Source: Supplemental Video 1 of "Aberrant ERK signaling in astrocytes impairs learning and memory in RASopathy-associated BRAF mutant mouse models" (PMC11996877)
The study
The authors use mice and human cortical spheroids to ask how BRAF K499E (KE), a gain-of-function mutation found in patients with RASopathies, acts in brain cells, including astrocytes. BRAF lies upstream of MEK and ERK.

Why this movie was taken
It compares spontaneous calcium activity with and without a MEK block in astrocytes. Adult C57BL/6 mice received AAVs in hippocampal CA1: BRAF WT or BRAF KE (GFAP promoter), plus saline or dnMEK1 (dominant-negative MEK1 K97M, GFAP promoter), and GCaMP6f (astrocyte promoter gfaABC1D). Hippocampal slices were then imaged by 2-photon microscopy. Grey level is GCaMP6f fluorescence, brighter when calcium rises. Four labelled panels: WT+Saline (top left), KE+Saline (top right), WT+dnMEK1 (bottom left), KE+dnMEK1 (bottom right). Each is a representative slice. The recording is stated to cover 3 minutes; no clock or scale bar is visible in the first and last frames, and the frame interval is not given.

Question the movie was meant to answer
How does spontaneous calcium activity in CA1 astrocytes compare between BRAF WT and BRAF KE, with and without dnMEK1?

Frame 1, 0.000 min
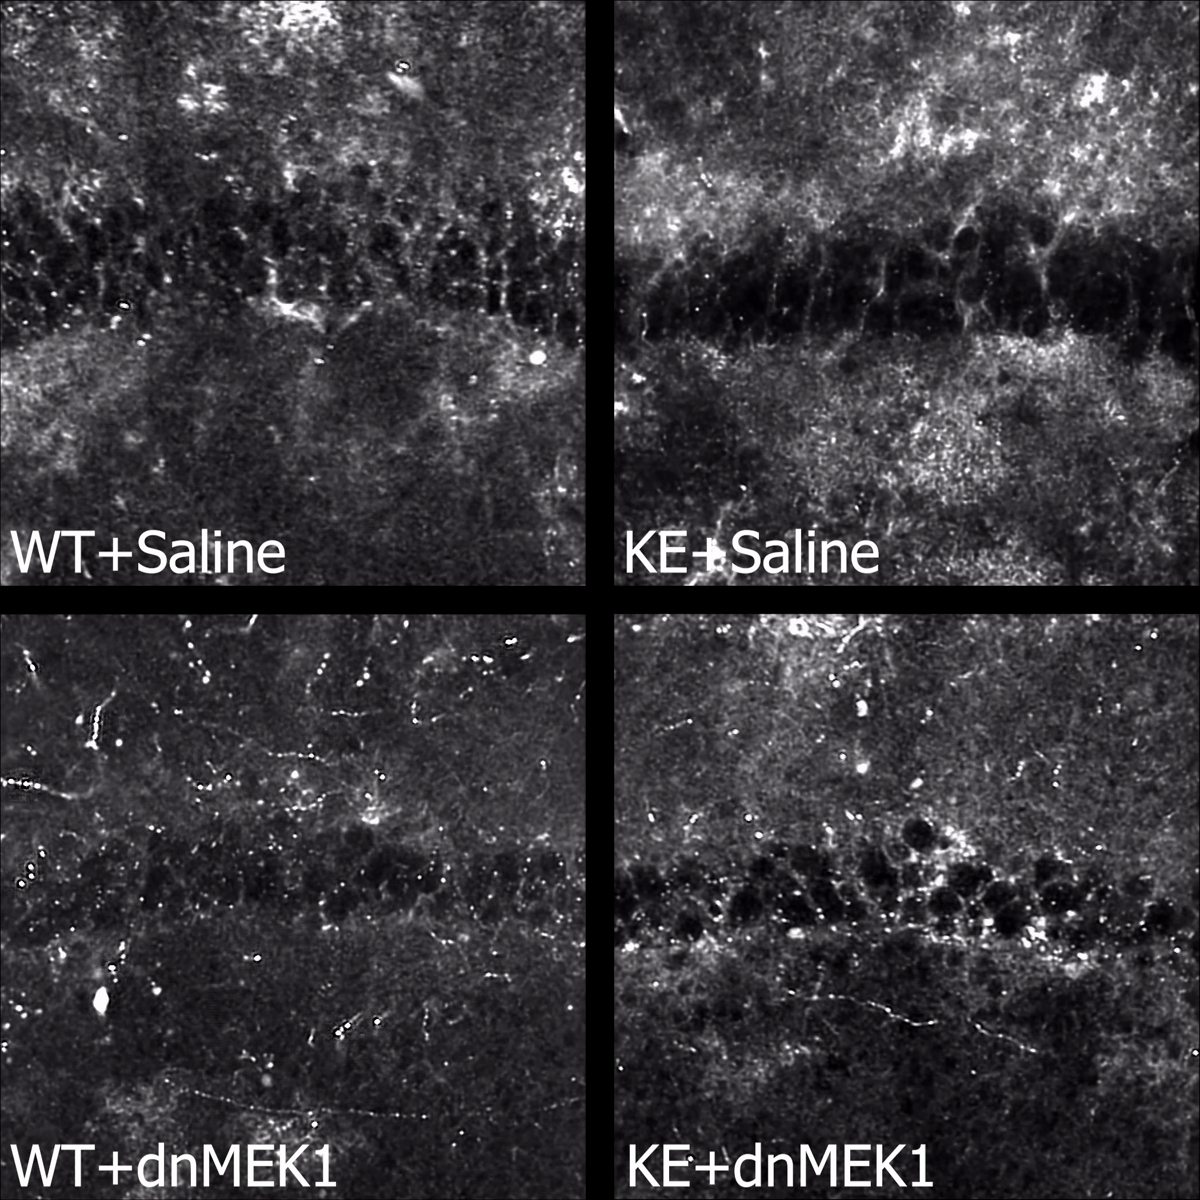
Each slice holds CA1 astrocytes wrapped around a dense row of pyramidal neurons. The neurons' cell bodies lack GCaMP6f and appear as dark, rounded gaps, while thin astrocyte processes thread between them and the neuropil on either side (stratum oriens and radiatum) fills with a fine, spongy mesh of astrocyte branches. In other work, astrocytes generate spontaneous calcium transients through IP3-triggered release from the ER, through entry across the plasma membrane, and through mitochondrial efflux in fine processes. Many are small and local; some spread through a whole cell.

The experiment asks whether overactive BRAF changes this activity, and whether blocking MEK just downstream reverses the change. ERK signalling probably acts slowly here, through gene expression and cell state, rather than by triggering each transient.

At this moment, KE+Saline astrocytes show broad patches of raised GCaMP6f signal, including a rounded, speckled one beside the pyramidal layer that may be one astrocyte's territory. WT+Saline has smaller bright patches and a bright process bordering the layer. Both dnMEK1 slices have dimmer neuropil with thin beaded fibres, which resemble axons and may reflect some neuronal expression. Brightness in one frame mixes calcium with sensor expression and display scaling, so only changes over time can reveal activity.

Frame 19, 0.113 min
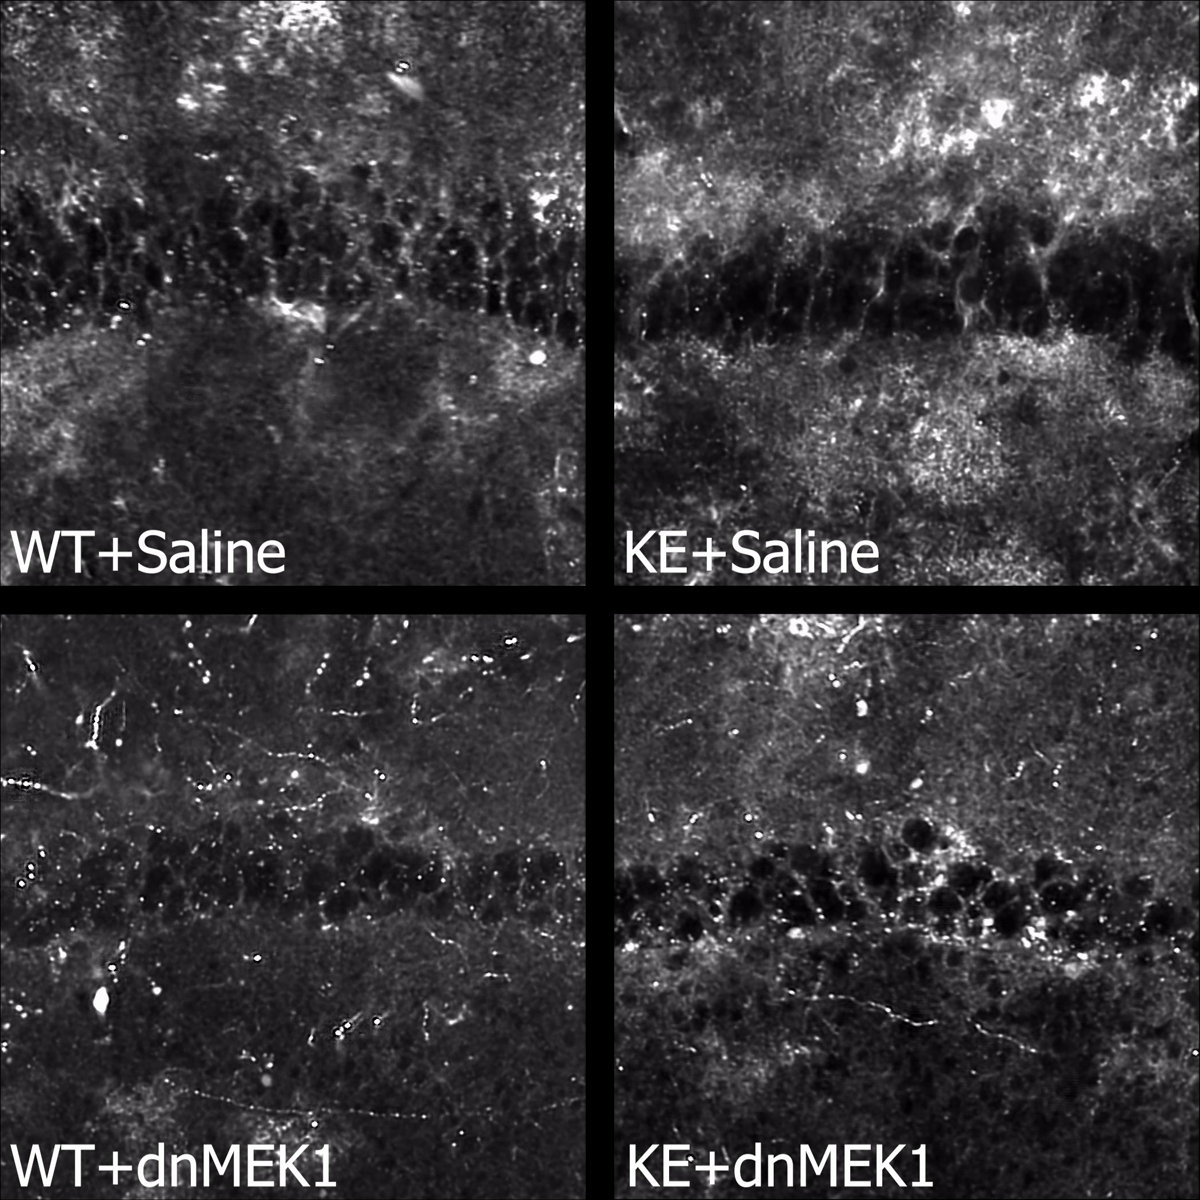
KE+Saline astrocytes are producing small, separate calcium events, each confined to part of a cell. In the neuropil away from the pyramidal layer, one compact spot fades within the first couple of seconds. Later, a compact spot brightens in the neuropil on the opposite side of the layer, and a branching process beyond the speckled patch also rises. This scattered timing suggests that local microdomains are releasing or admitting calcium independently, with no wave crossing the network.

WT+Saline astrocytes are active too: signal falls in the arm of the bright process reaching between neurons, while its stretch along the layer stays bright, and a spot elsewhere beside the layer rises. The broad speckled KE patch barely changes, so it may reflect resting calcium or sensor expression more than a transient.

WT+dnMEK1 astrocytes make a few small transients: a spongy patch deep in the neuropil brightens and begins to fade, while sites beside the neurons dim. KE+dnMEK1 stays nearly steady. That fits reduced activity after the MEK block, but seven seconds is too short to rank the groups.

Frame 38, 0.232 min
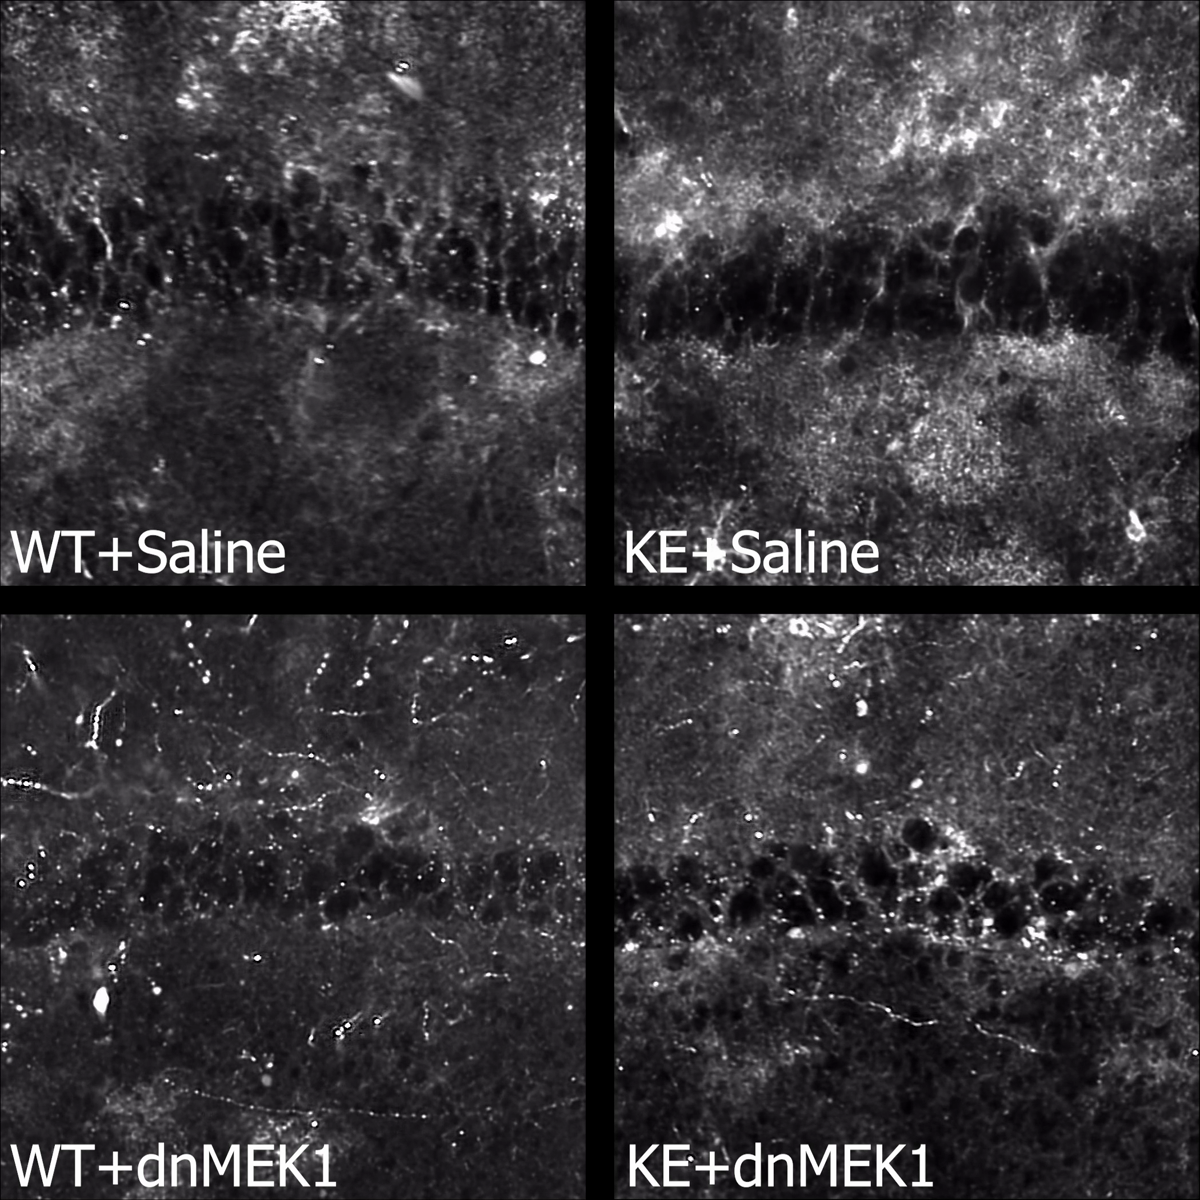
KE+Saline astrocytes keep switching active sites, as calcium clears from one domain and rises in others. The two compact spots in the neuropil fade, then a spot in the opposite part of that layer, near the neurons, flares within about two seconds and stays up. Shortly after, two branched structures light up deep in the neuropil across the pyramidal layer. One has a ring-like centre with fine branches, so calcium has probably risen in an astrocyte's soma and proximal branches, or in an endfoot around a small vessel. No front links these distant sites, which still favours independent events. The speckled patch holds steady, as expected of resting signal.

WT+Saline astrocytes are also active. The process along the layer, bright until now, dims over several seconds, showing that its brightness was partly a slow calcium transient. The spot beside the layer falls too, while processes between and around other neurons rise.

WT+dnMEK1 astrocytes fire as well: a branched patch touching the neurons rises over about five seconds and is only starting to fade, while the deep neuropil patch dims. Local release therefore survives the MEK block with WT BRAF. KE+dnMEK1 shows no clear transient, though low expression could contribute.

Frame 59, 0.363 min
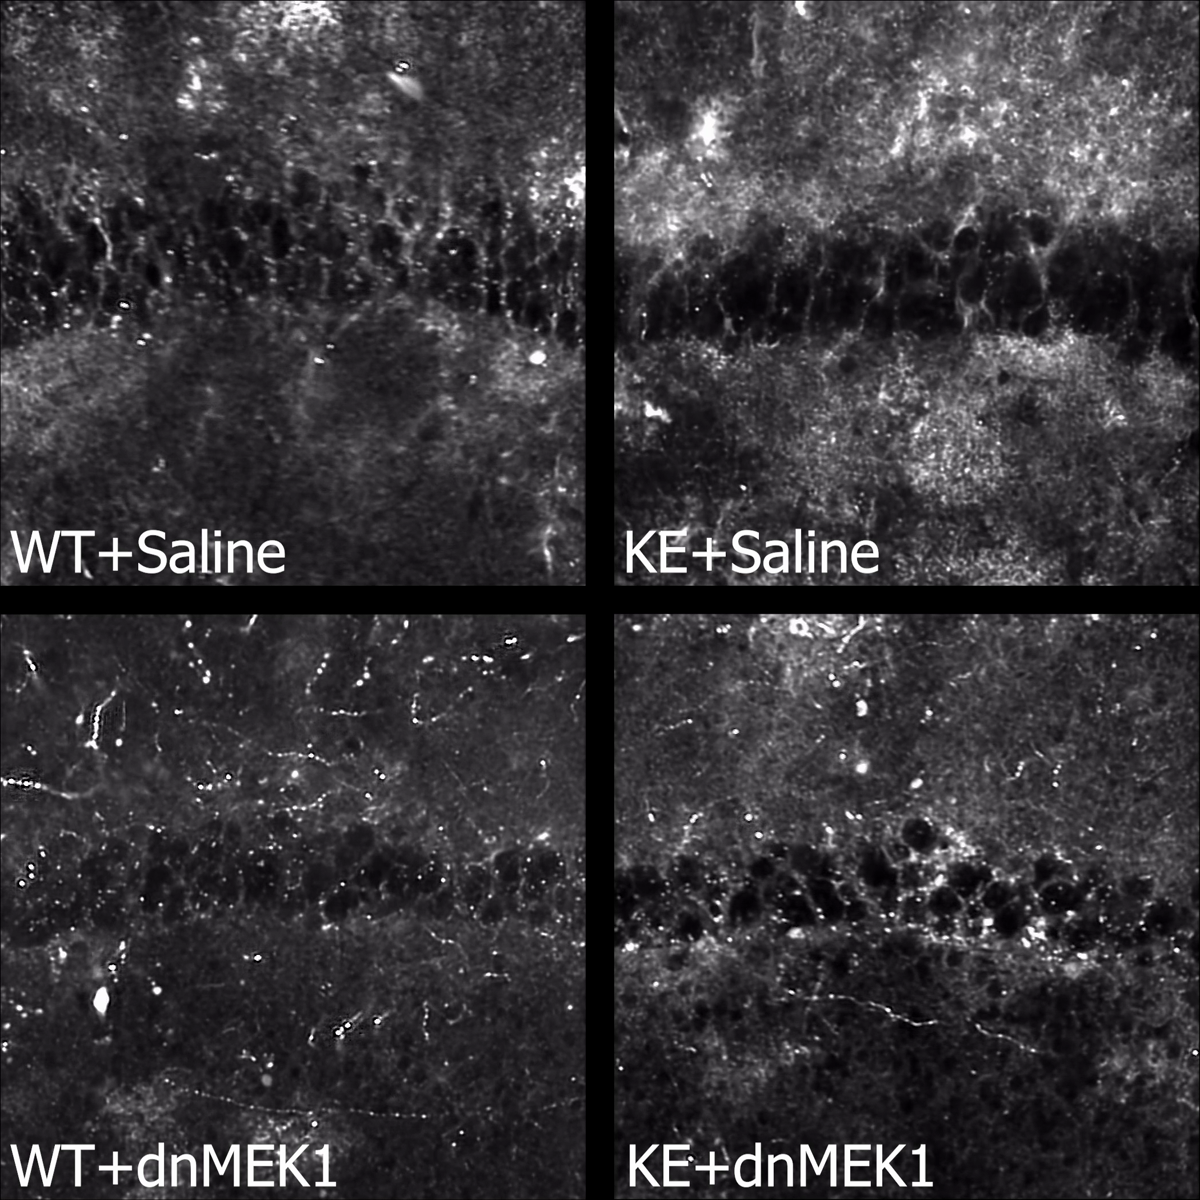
KE+Saline astrocytes clear calcium from one set of domains while others switch on. The two branched structures deep in the neuropil, including the ring-centred one, fade to background within about three seconds, so calcium was removed quickly, probably by SERCA and plasma-membrane pumps. The spot near the neurons stays up longer. While it is still bright, a patch farther from the layer rises, and it remains high as the spot fades, perhaps in another branch of the same cell or in a neighbour; no moving front joins the two. Late in the interval, a compact spot flares across the layer and a distant process brightens.

WT+Saline astrocytes also fire locally: a thin process deep in the neuropil and a cluster bordering the layer both rise near the end.

In WT+dnMEK1, the branched patch beside the neurons fades over a few seconds, and a separate process farther along the layer's border brightens in the second half, so independent local transients continue under the MEK block. KE+dnMEK1 remains steady. KE+Saline still looks busiest, though each panel is a single slice.

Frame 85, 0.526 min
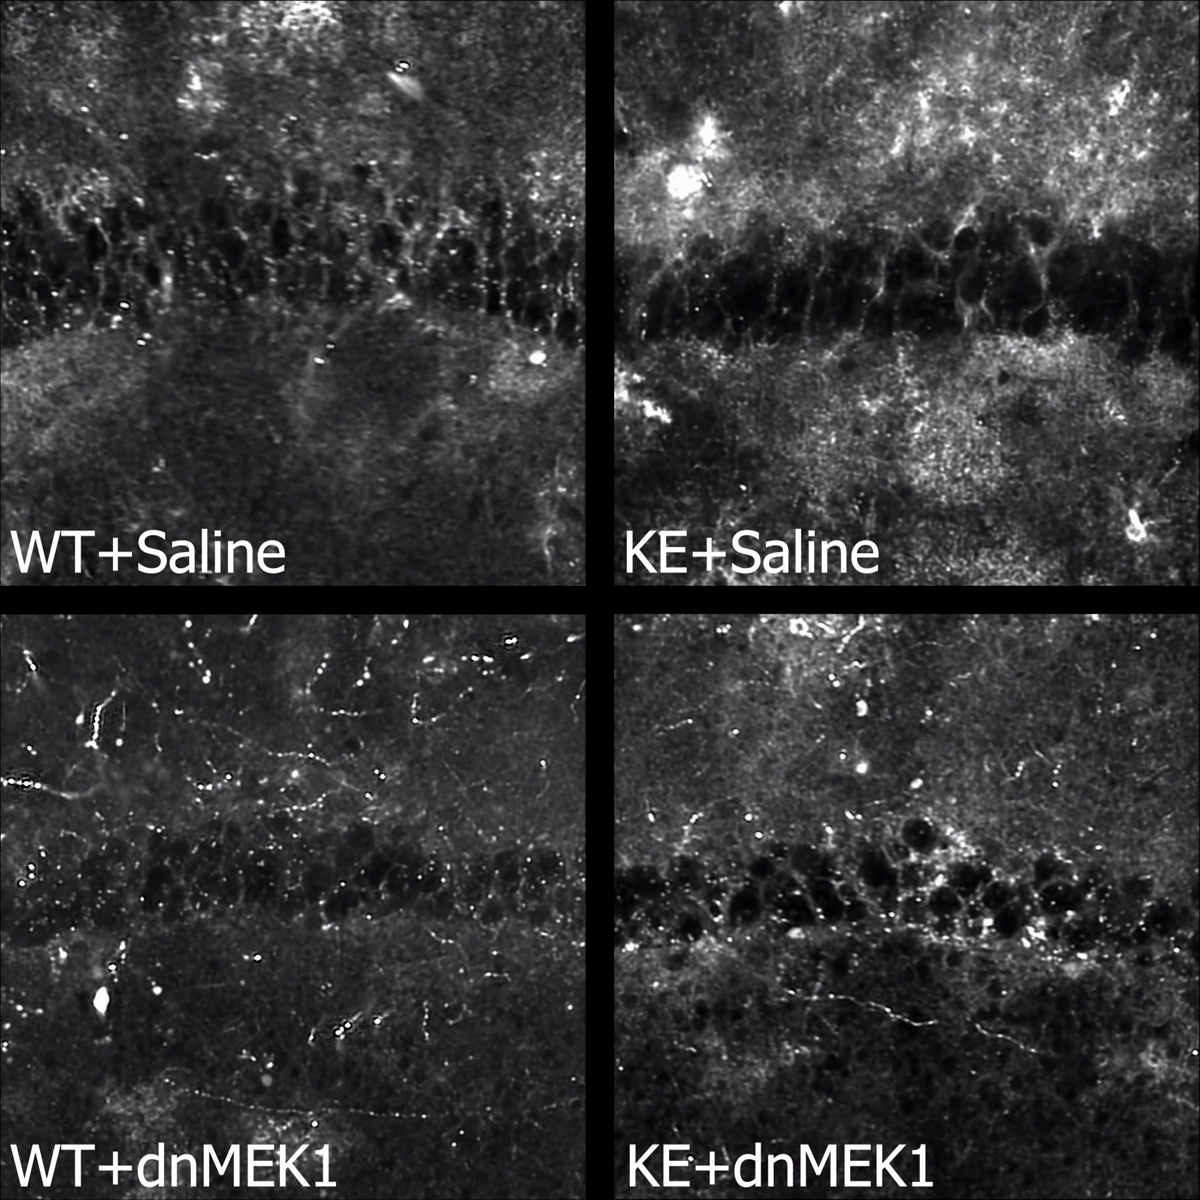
KE+Saline astrocytes are now reusing sites that fired before. The patch farther from the neurons loses its calcium over about four seconds; a spot between it and the pyramidal layer then flares within about three seconds and stays bright, and the patch rises again two to three seconds behind it. This spot lies farther from the neurons than the one that fired earlier, so the patch has now followed two different neighbours. Coupled domains in one astrocyte remain possible, but separate domains firing by chance fit as well. The ring-centred structure across the layer lights up again, about 19 seconds after its last rise, and the other branched site deep in that neuropil has already flared and subsided, about 12 seconds after its own. Such repeats probably reflect ER refilling and renewed IP3-driven release, on a different clock at each site. The compact spot at the slice's edge stays high and gains a neighbouring branch.

WT+Saline astrocytes continue with smaller events: the cluster bordering the layer fades over several seconds while a process at the opposite edge of the layer rises.

In WT+dnMEK1, the recently lit process along the layer's border fades, and a deep patch rises. KE+dnMEK1 brightens faintly in a patch deep at the slice's edge, so it is much quieter than KE+Saline but perhaps not silent.

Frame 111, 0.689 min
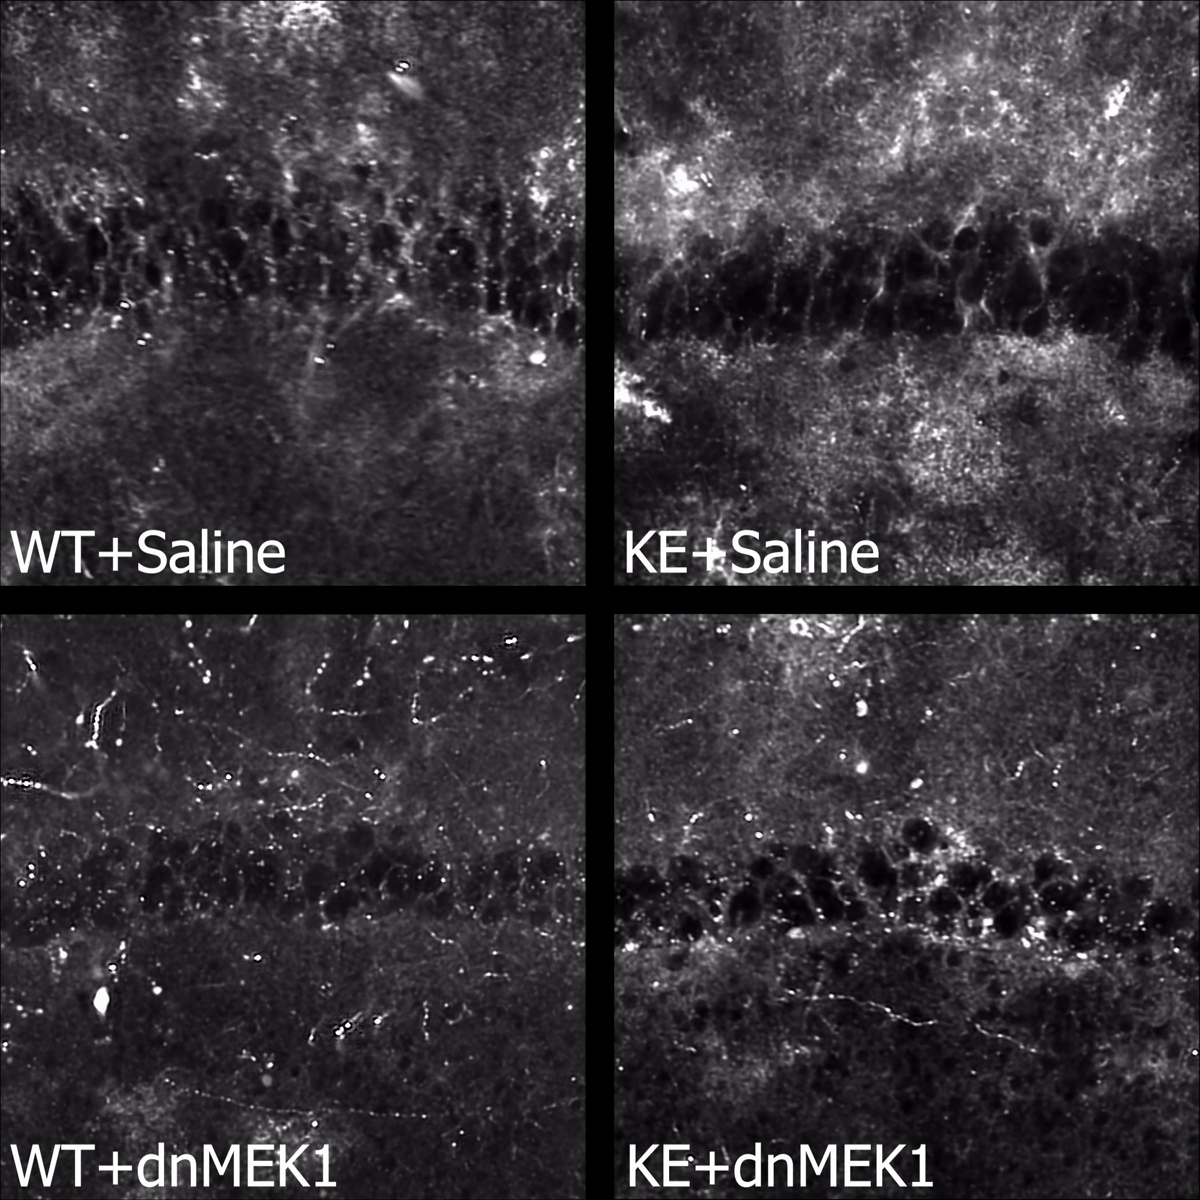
KE+Saline astrocytes are ending one round of local calcium release and starting another elsewhere. Beside the pyramidal layer, the spot nearer the neurons starts to dim after about five seconds but is still raised at the end. The patch behind it reaches its peak later, then drops faster and clears first. The patch therefore lags in its rise but not in its decay. Calcium or IP3 spreading along a branch could give this, with faster removal in the patch, but so could two separate domains or a shared input.

Across the layer, the ring-centred structure clears within about five seconds. The other branched site deep in the neuropil then fires again, roughly 12 to 13 seconds after its last flare, so a second domain is also cycling, faster than the ring. The compact site at the slice's edge remains high and broadens, so some domains sustain calcium far longer than others.

WT+Saline astrocytes brighten processes at the layer's border and fade one deep across it, so they are active but in dimmer events. In WT+dnMEK1, a deep neuropil patch and a ring-like process near the neurons rise and fall within seconds, and a beaded, axon-like fibre lights up briefly. KE+dnMEK1 shows no clear transient.

